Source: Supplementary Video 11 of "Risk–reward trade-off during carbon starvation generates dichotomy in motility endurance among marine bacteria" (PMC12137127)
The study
The authors film many strains of marine bacteria by video microscopy, before and during carbon starvation, and track single cells to measure swimming speed and the fraction of motile cells.

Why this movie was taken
It illustrates an image-processing step used before cell tracking. The cells are Marinobacter sp. F3R08, in a chamber 1 mm deep, imaged at mid-plane by phase contrast without any fluorescent marker. Left: raw images. Right: the same images after background correction, in which the median intensity of each pixel over the whole video was subtracted. The video lasts 30 s (750 frames, 25 frames per second, real time). Unless noted otherwise, the videos use a 20x objective and cover 0.65 mm x 0.65 mm. No scale bar or clock is visible in the frames supplied. The caption does not say whether these cells were growing or starved. About half of the frames in the file appear to be duplicates.

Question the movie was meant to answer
How do the raw and the background-corrected images compare, and what can be seen of the cells in each?

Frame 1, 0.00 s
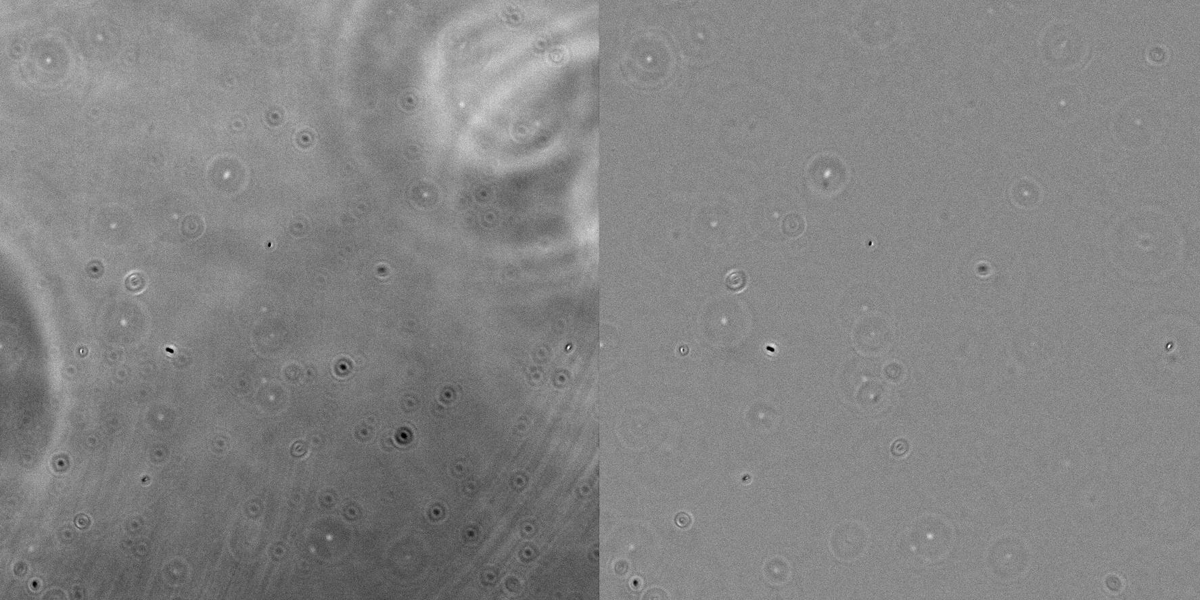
The system is a dilute suspension of *Marinobacter* sp. F3R08, a rod-shaped marine bacterium. In other work, a *Marinobacter* relative swims with a single polar flagellum (PMC3035377); the rotary motors of such flagella are powered by ions flowing into the cell. Swimming lets such cells explore patchy nutrients but costs energy, so the study asks how speed and the motile fraction change when carbon runs out. Filming mid-depth in a 1 mm chamber keeps observed cells away from walls, which can trap swimmers or bend their paths.

At this moment a few cells lie near the focal plane as compact dark bodies, one clearly rod-shaped. Many others sit above or below it, each surrounded by diffraction rings that widen with defocus, so the population is spread through depth and well separated. Flagella are too thin to see here.

The corrected image keeps these cells but loses many small dark-centred rings present in the raw one. Those objects must have held position for most of the 30 s, so they are probably dirt in the optical path; cells stuck to the chamber walls would lie about half a millimetre away, too far to give such tight rings. The retained cells moved or changed during the video, but drift or Brownian motion could also cause this. One frame cannot reveal who is swimming, or whether the cells are growing or starved.

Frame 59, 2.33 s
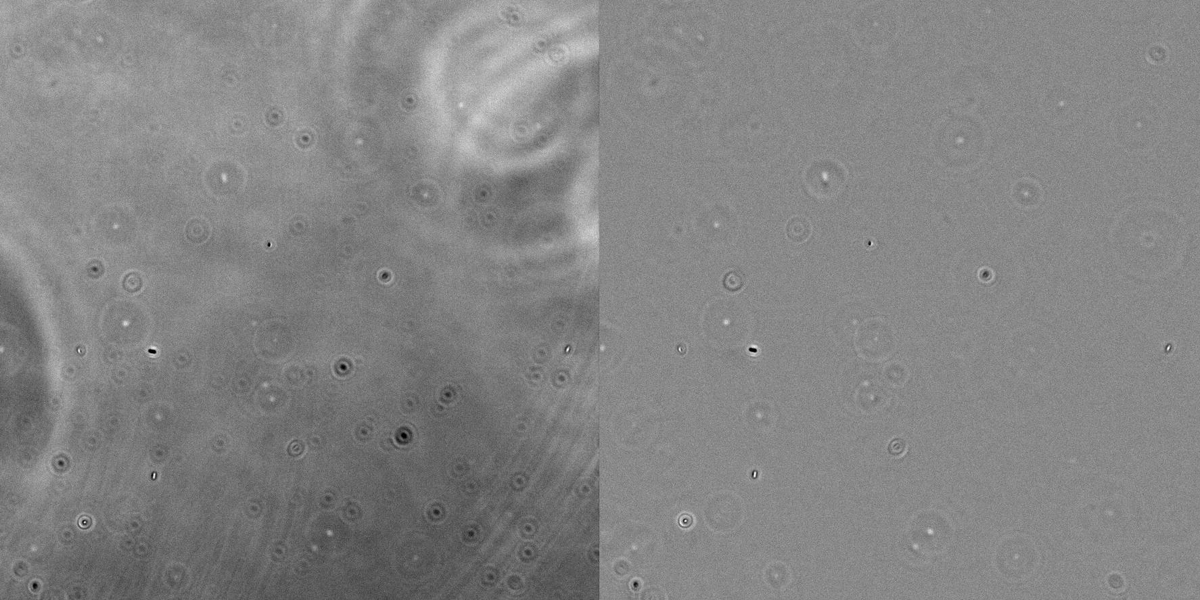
The suspension contains a few fast swimmers, at least one slower runner and many cells that barely travel. Two out-of-focus cells cross the field on fairly straight paths: one starts at the upper right and covers about 150 µm, and another in the lower half covers roughly 135 µm. That is about 60 µm/s in projection, so true speeds could be higher. A fainter upper-left cell covers about 60 µm at 40 µm/s before fading near 1.4 s. They pass neighbours that stay nearly in place, so their own flagellar motors, not flow, probably drive them.

The sharp rod moves steadily about 20 µm, near 8 µm/s. This is too far for Brownian motion, which would shift such a cell only a micrometre or two, but it could be weak swimming or local flow. A second cell shifts only about 10 µm while turning from tilted to side-on and sharpening; tumbling by rotational diffusion is enough to explain the turn.

Other retained cells creep only a few micrometres in differing directions, so surviving subtraction does not mean a cell is motile. In the corrected image, the faint swimmers stand clear of fixed rings.

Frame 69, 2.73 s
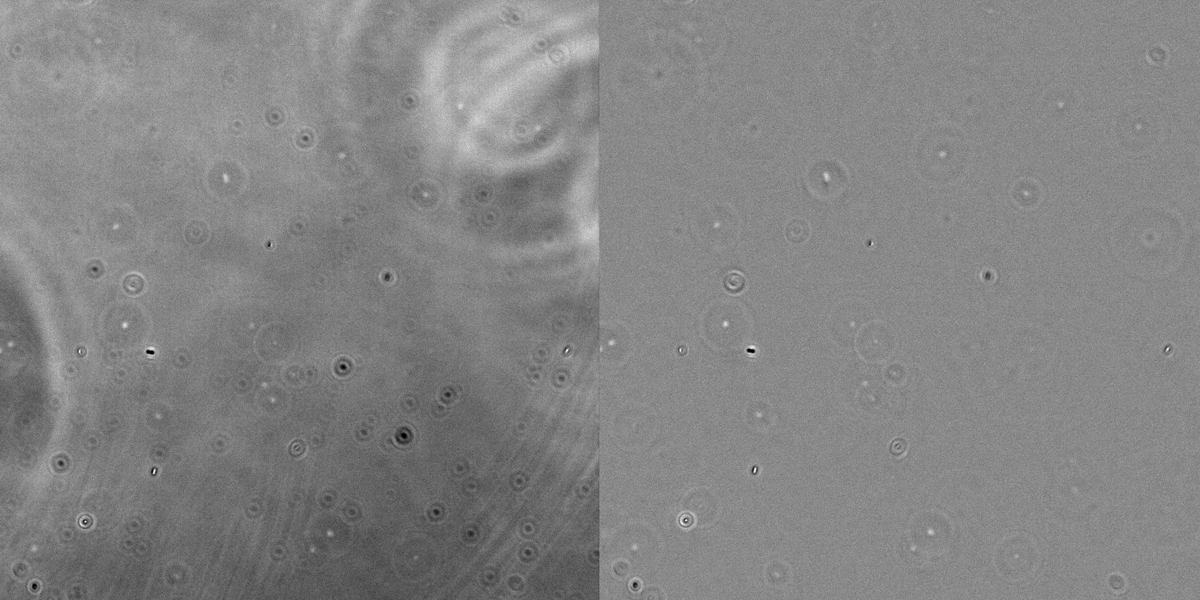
The fast cells keep swimming while other cells advance slowly, so the motile group probably spans a range of speeds. A defocused cell in the upper half and another low in the left half each cover about 25 µm in 0.4 s on nearly straight paths. That is roughly 60 µm/s, the same as before, as expected from steadily running flagellar motors. A fainter cell at lower right may be faster still.

Among cells near focus, the sharp rod advances about 3 µm, roughly along its long axis, while a second rod moves 4 to 5 µm along its own, almost perpendicular axis. Diffusion would give well under a micrometre in this time, and uniform flow would carry both rods the same way. Weak swimming now looks likelier than flow for the sharp rod. A third cell, moving the opposite way to that rod, goes from ringed to a compact dark spot, so it probably shifted in depth or tilted. Several neighbours barely move.

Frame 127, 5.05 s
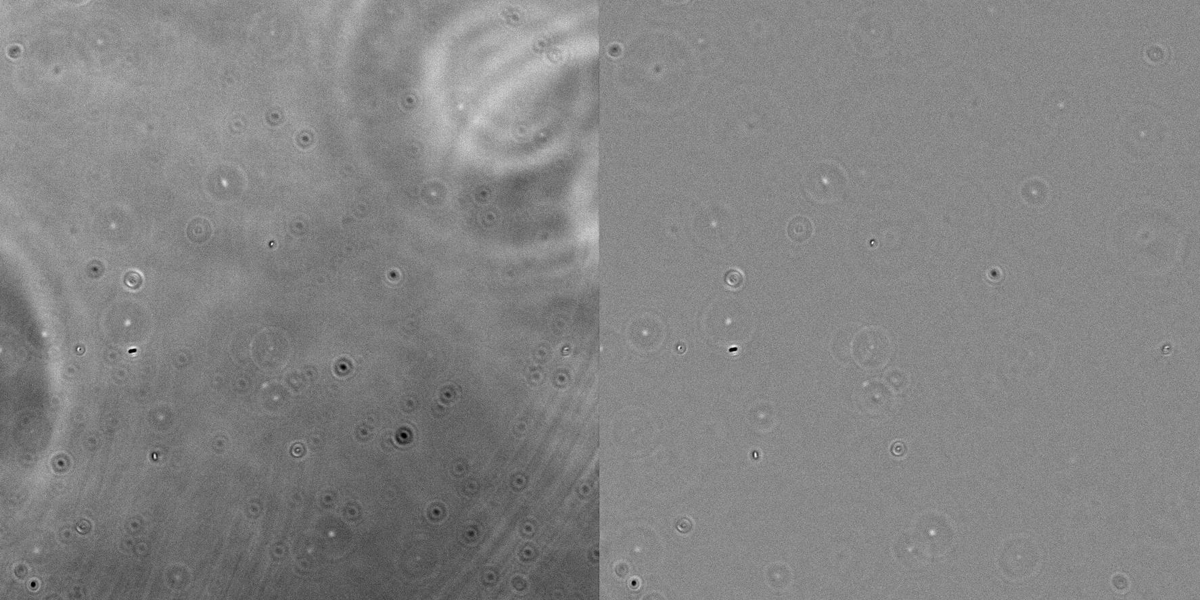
Swimming is not continuous in every cell: one defocused cell near the left edge covers about 25 µm in 0.4 s, slows, then stays almost in place from about 3.5 s. Its rings hardly change, so it did not simply turn to swim in depth; its flagellar motor probably paused. Another low in the left half keeps running leftward at about 65 µm/s and leaves the field. The fast cell in the upper half fades as its rings widen, probably swimming out in depth.

The sharp rod and the second rod travel about 20 and 16 µm on their perpendicular headings, at 7 to 8 µm/s, which supports slow swimming over shared flow. The second rod tilts one way and then the other without losing its course. Two other small cells go from elongated to rounder while barely travelling, consistent with passive tumbling.

A new cell appears near the upper-left edge by 5.05 s, where it overlaps a fixed ring in the raw image but stands alone after subtraction.

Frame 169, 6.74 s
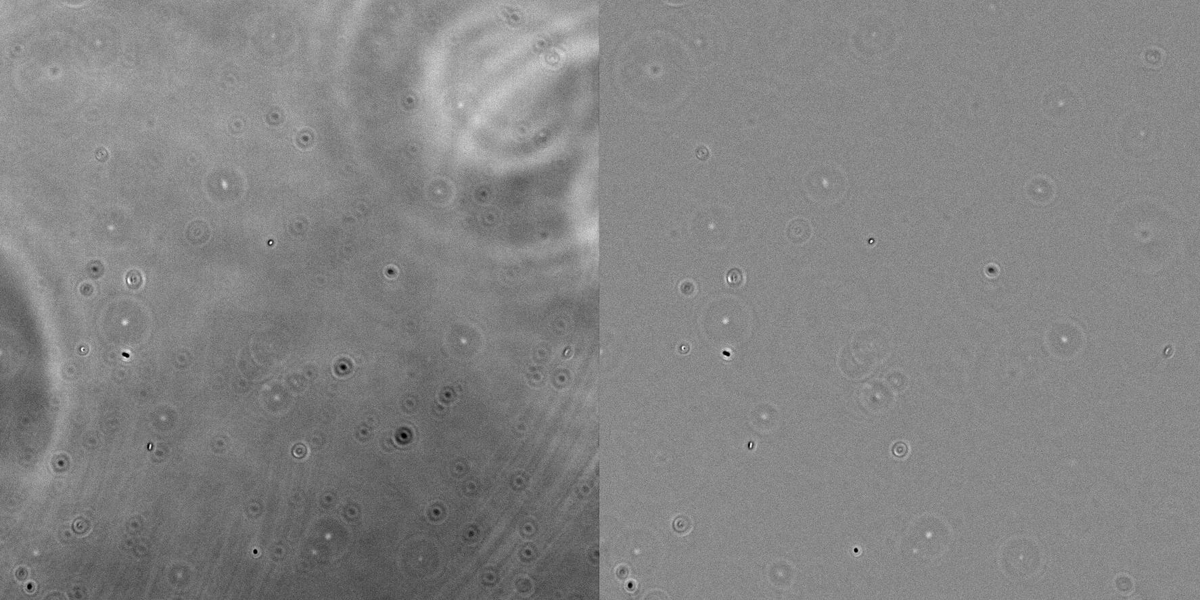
Swimming restarts here, which supports an interrupted motor over a dead cell. The defocused cell near the left edge, the one that stalled earlier, gathers speed after about 5.2 s and covers about 65 µm. Its rings tighten as it goes, so it is also changing depth, nearing the focal plane; while it stood still they had stayed the same size.

The cell from the upper-left edge covers about 145 µm, averaging near 85 µm/s. It sharpens around 5.3–5.6 s, then regains rings, so it probably swims obliquely through the focal plane. Another swimmer enters from the right edge and averages roughly 140 µm/s, more than twice the earlier runners, with steps of nearly equal length. Near the lower edge, a faint ringed cell becomes compact by 6.74 s, entering focus.

The two slow rods still creep at 5–7 µm/s. The second repeatedly tilts side to side while holding its course, perhaps body wobble from flagellar rotation, although Brownian rotation also contributes. Most other cells hardly travel.

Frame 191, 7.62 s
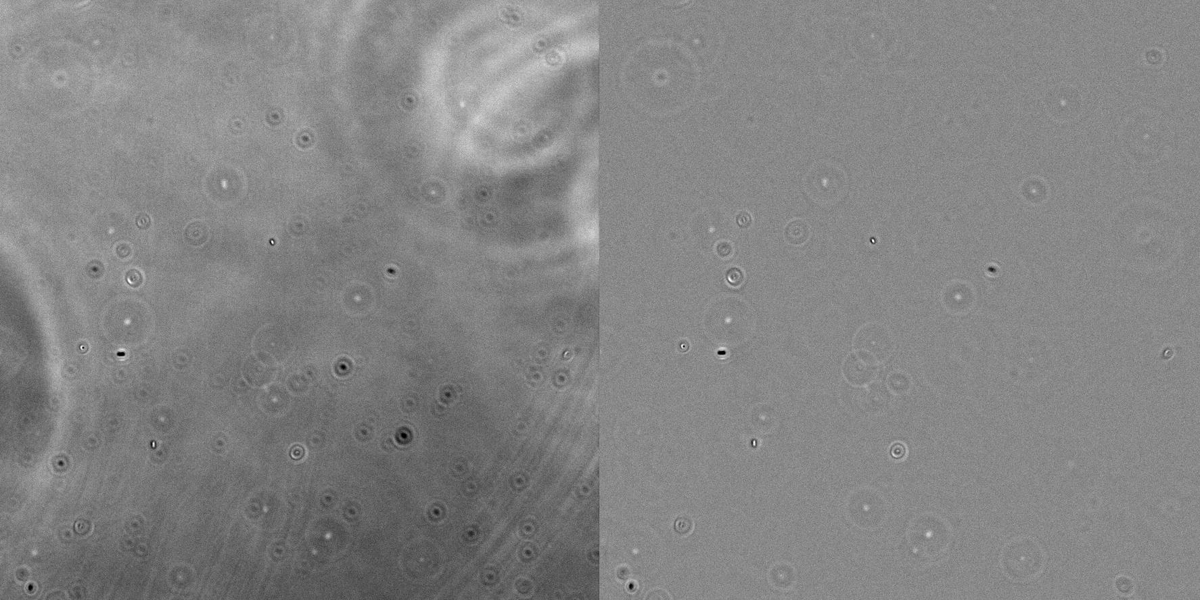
Individual cells hold their own swimming speeds, so motility varies between cells in this shared medium. The fastest, probably the swimmer that entered from the right edge, covers another 125 µm at about 140 µm/s. A cell in the upper left averages about 100 µm/s toward the lower right. The restarted cell near the left edge continues at about 65 µm/s; it crosses a fixed ring without visible deflection, sharpens, then defocuses. Its image merges with that ring in the raw view but stays separate after subtraction, which would make it easier to track.

The compact cell near the lower edge travels about 48 µm while rings spread around it, so it is probably swimming obliquely through focus.

A dark rod in the left half edges one way about 3 µm, then returns about 8 µm after swinging side-on. This hints at motor reversal, a known behaviour of polarly flagellated bacteria, but one episode cannot establish it. A nearby tilting rod creeps the opposite way, partly sideways to its long axis, which argues against shared flow.

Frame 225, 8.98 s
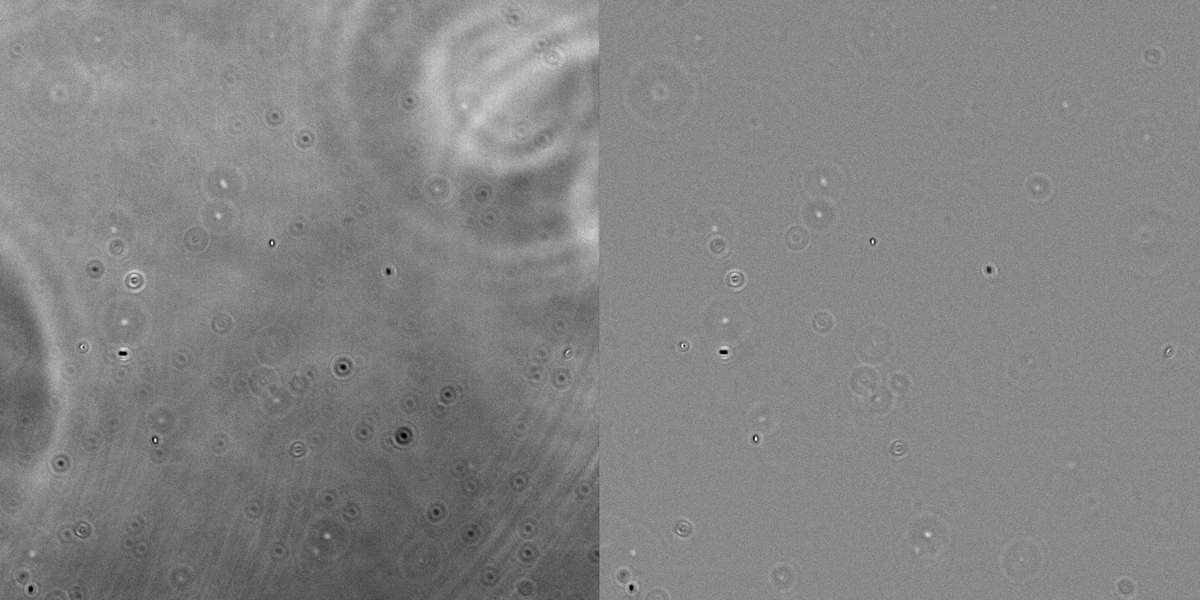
A ringed cell in the upper left reverses course, better evidence of flagellar motor reversal than the dark rod's earlier back-and-forth. It is the cell that stalled near the left edge and restarted. It advances about 20 µm until just after 8 s, then returns about 30 µm along nearly the same line by 8.74 s, at roughly 45–55 µm/s, and then nearly stops. Its rings keep the same size throughout, so it reversed and stopped within one depth. Diffusion is far too weak for this, and neighbours do not share the motion. A runner passes some 20 µm away near the turn, but its flow is probably too weak at that distance to cause it.

That runner, probably the cell tracked earlier at 100 µm/s, holds its heading and speed for another 140 µm. Another swimmer, probably the fastest one, covers about 175 µm at 130 µm/s while its path bends by tens of degrees without stopping, so a cell can change direction without reversing. A faint swimmer in the lower half fades after 8.06 s, probably leaving focus.

The dark rod ends near where it began, but it backs up again: it slides about 5 µm along its long axis at roughly 10 µm/s around 8.4–8.7 s, more than diffusion would give. This second back-and-forth strengthens the hint of reversal in a weak swimmer. The other tilting rod creeps about 5 µm.

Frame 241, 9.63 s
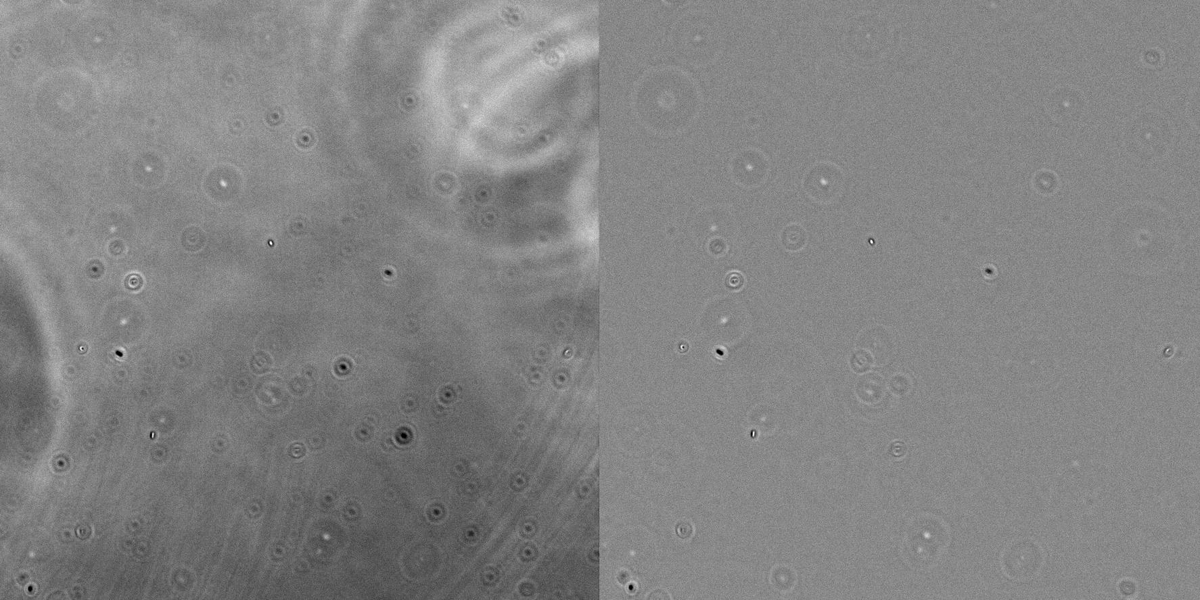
Swimming speed stays a steady property of individual cells over this interval. In the upper left, a ringed cell covers about 90 µm at roughly 140 µm/s along a gently curving path. It is probably the fastest cell tracked earlier. Its rings widen only slightly, so most of this motion lies in the image plane. Another ringed cell, probably the 100 µm/s runner, goes nearly the opposite way, toward the lower right, for about 60 µm at 90 µm/s. Opposed headings among neighbours again rule out shared flow.

The fastest cell starts within about 35 µm, in projection, of a nearly motionless ringed cell that does not visibly shift. Passing swimmers therefore do not noticeably push neighbours here, though the two may differ in depth.

A strongly defocused cell near the upper-left corner drifts about 11 µm, between the runners and creepers in speed. The dark rod, which had just shuttled along its axis, moves back about 4 µm while turning oblique. That exceeds expected diffusion, so weak or intermittent propulsion is likely. The other tilting rod still creeps, and most cells barely move.

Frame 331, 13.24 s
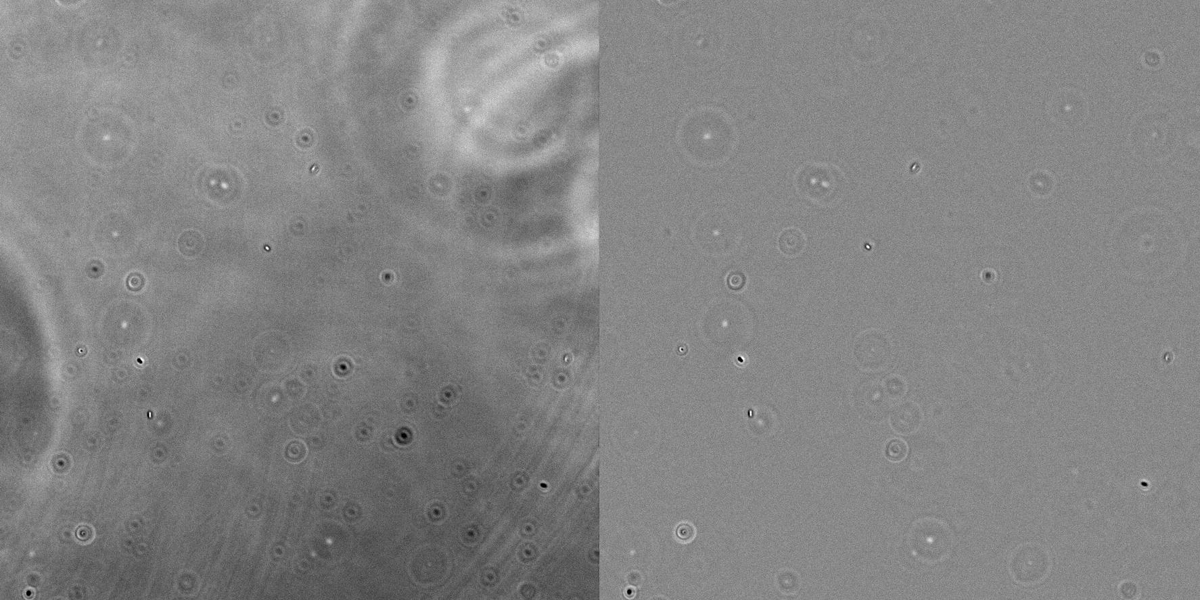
A stalled swimmer restarts, more evidence that swimming here can be interrupted. The nearly motionless ringed cell in the upper left, the same cell that stalled earlier, reversed and then stopped, sets off after about 10.8 s and covers roughly 120 µm at about 50 µm/s, close to its earlier speed. Its rings held one size while it stood still and widen only once it moves, so it had truly paused rather than swum along the line of sight. By 13.24 s its image overlaps that of a stationary cell, giving two bright centres; the two may lie at different depths.

The 100 µm/s runner holds its speed for another 340 µm toward the lower right, curving gently and sharpening into a compact dark body as it swims into the focal plane. Another fast cell enters at the top edge by 12.03 s and averages about 125 µm/s.

The dark rod stays put until about 10.8 s, then advances over 20 µm at nearly 10 µm/s, roughly opposite to the heading it crept on in the first seconds. This persistent travel strengthens the case for intermittent propulsion. The tilting rod creeps on steadily at 6 µm/s, while most other cells barely move.

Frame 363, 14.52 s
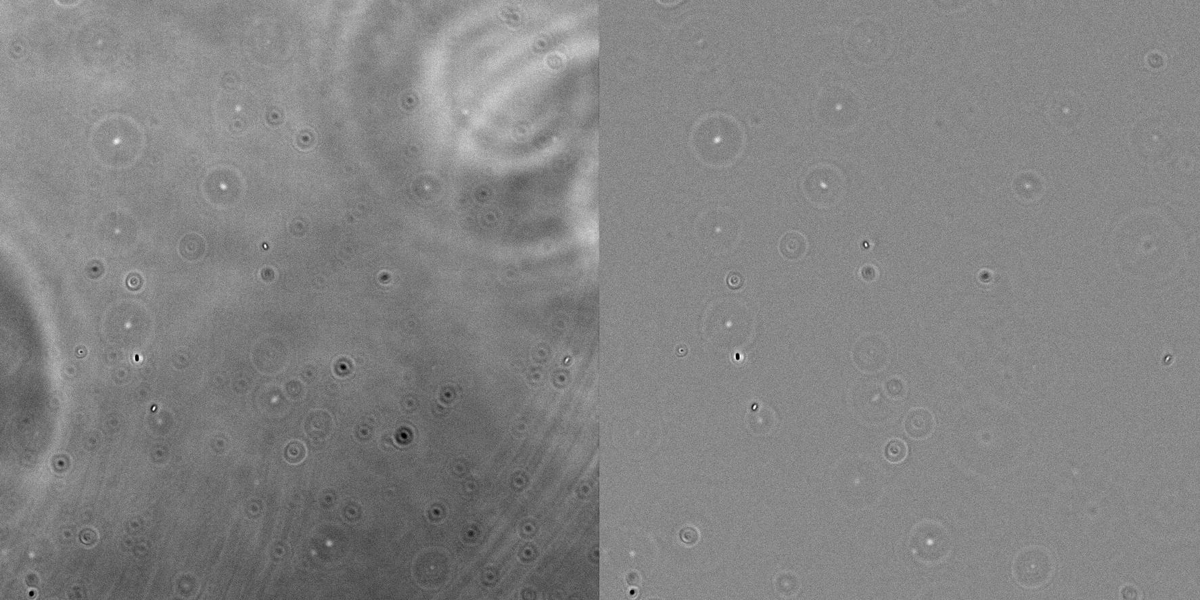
The fast cells keep running, and two of them pass neighbours without visibly disturbing them. The restarted swimmer in the upper left moves out of its overlap with the stationary cell and continues about 80 µm toward the top edge at 65 µm/s. The stationary cell hardly shifts, so they probably overlapped only in projection, at different depths.

A second swimmer, possibly the one that entered at the top edge, covers about 125 µm, sharpening and then regaining rings. Its projected speed falls from about 115 µm/s to below 60 µm/s as it defocuses, so it probably pitches into depth, although real slowing would look similar. It passes about 10 µm from a small, near-focus cell that barely moves. The 100 µm/s runner leaves at the right edge, still in focus.

The dark rod slows to about 4 µm/s while turning, consistent with intermittent propulsion; the tilting rod keeps 6–7 µm/s. Other ringed cells drift 10–15 µm in differing directions, again arguing against shared flow.

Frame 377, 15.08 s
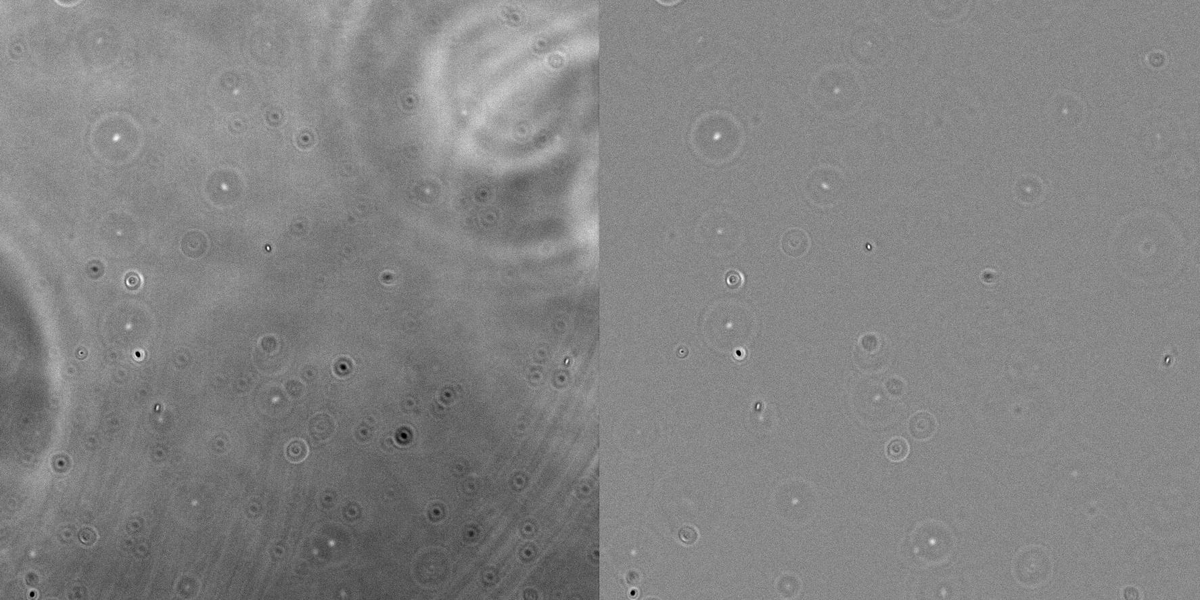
Fast swimming resumes after a very brief slowdown. The swimmer that had slowed while defocusing recovers within about 0.1 s and travels straight on past its near-motionless neighbour for about 75 µm, averaging 130 µm/s. The slow phase lasted only about a quarter of a second, while other swimmers held their pace. Its rings stop widening as it speeds up, so it probably pitched into depth and levelled out again, although a momentary motor slowdown would look similar. A fainter cell in the lower half covers about 70 µm almost perpendicular to it, near 125 µm/s, its centre brightening as it probably nears focus.

In the upper left, the restarted swimmer covers only about 20 µm, near 35 µm/s and about half its recent speed, while its rings widen. It is probably turning out of the image plane, so this lower projected speed need not mean a slower motor. A ringed cell near the dark rod suddenly brightens around 14.9 s without travelling, so it probably tilted or shifted slightly in depth. The dark and tilting rods each creep about 4 µm in different directions.

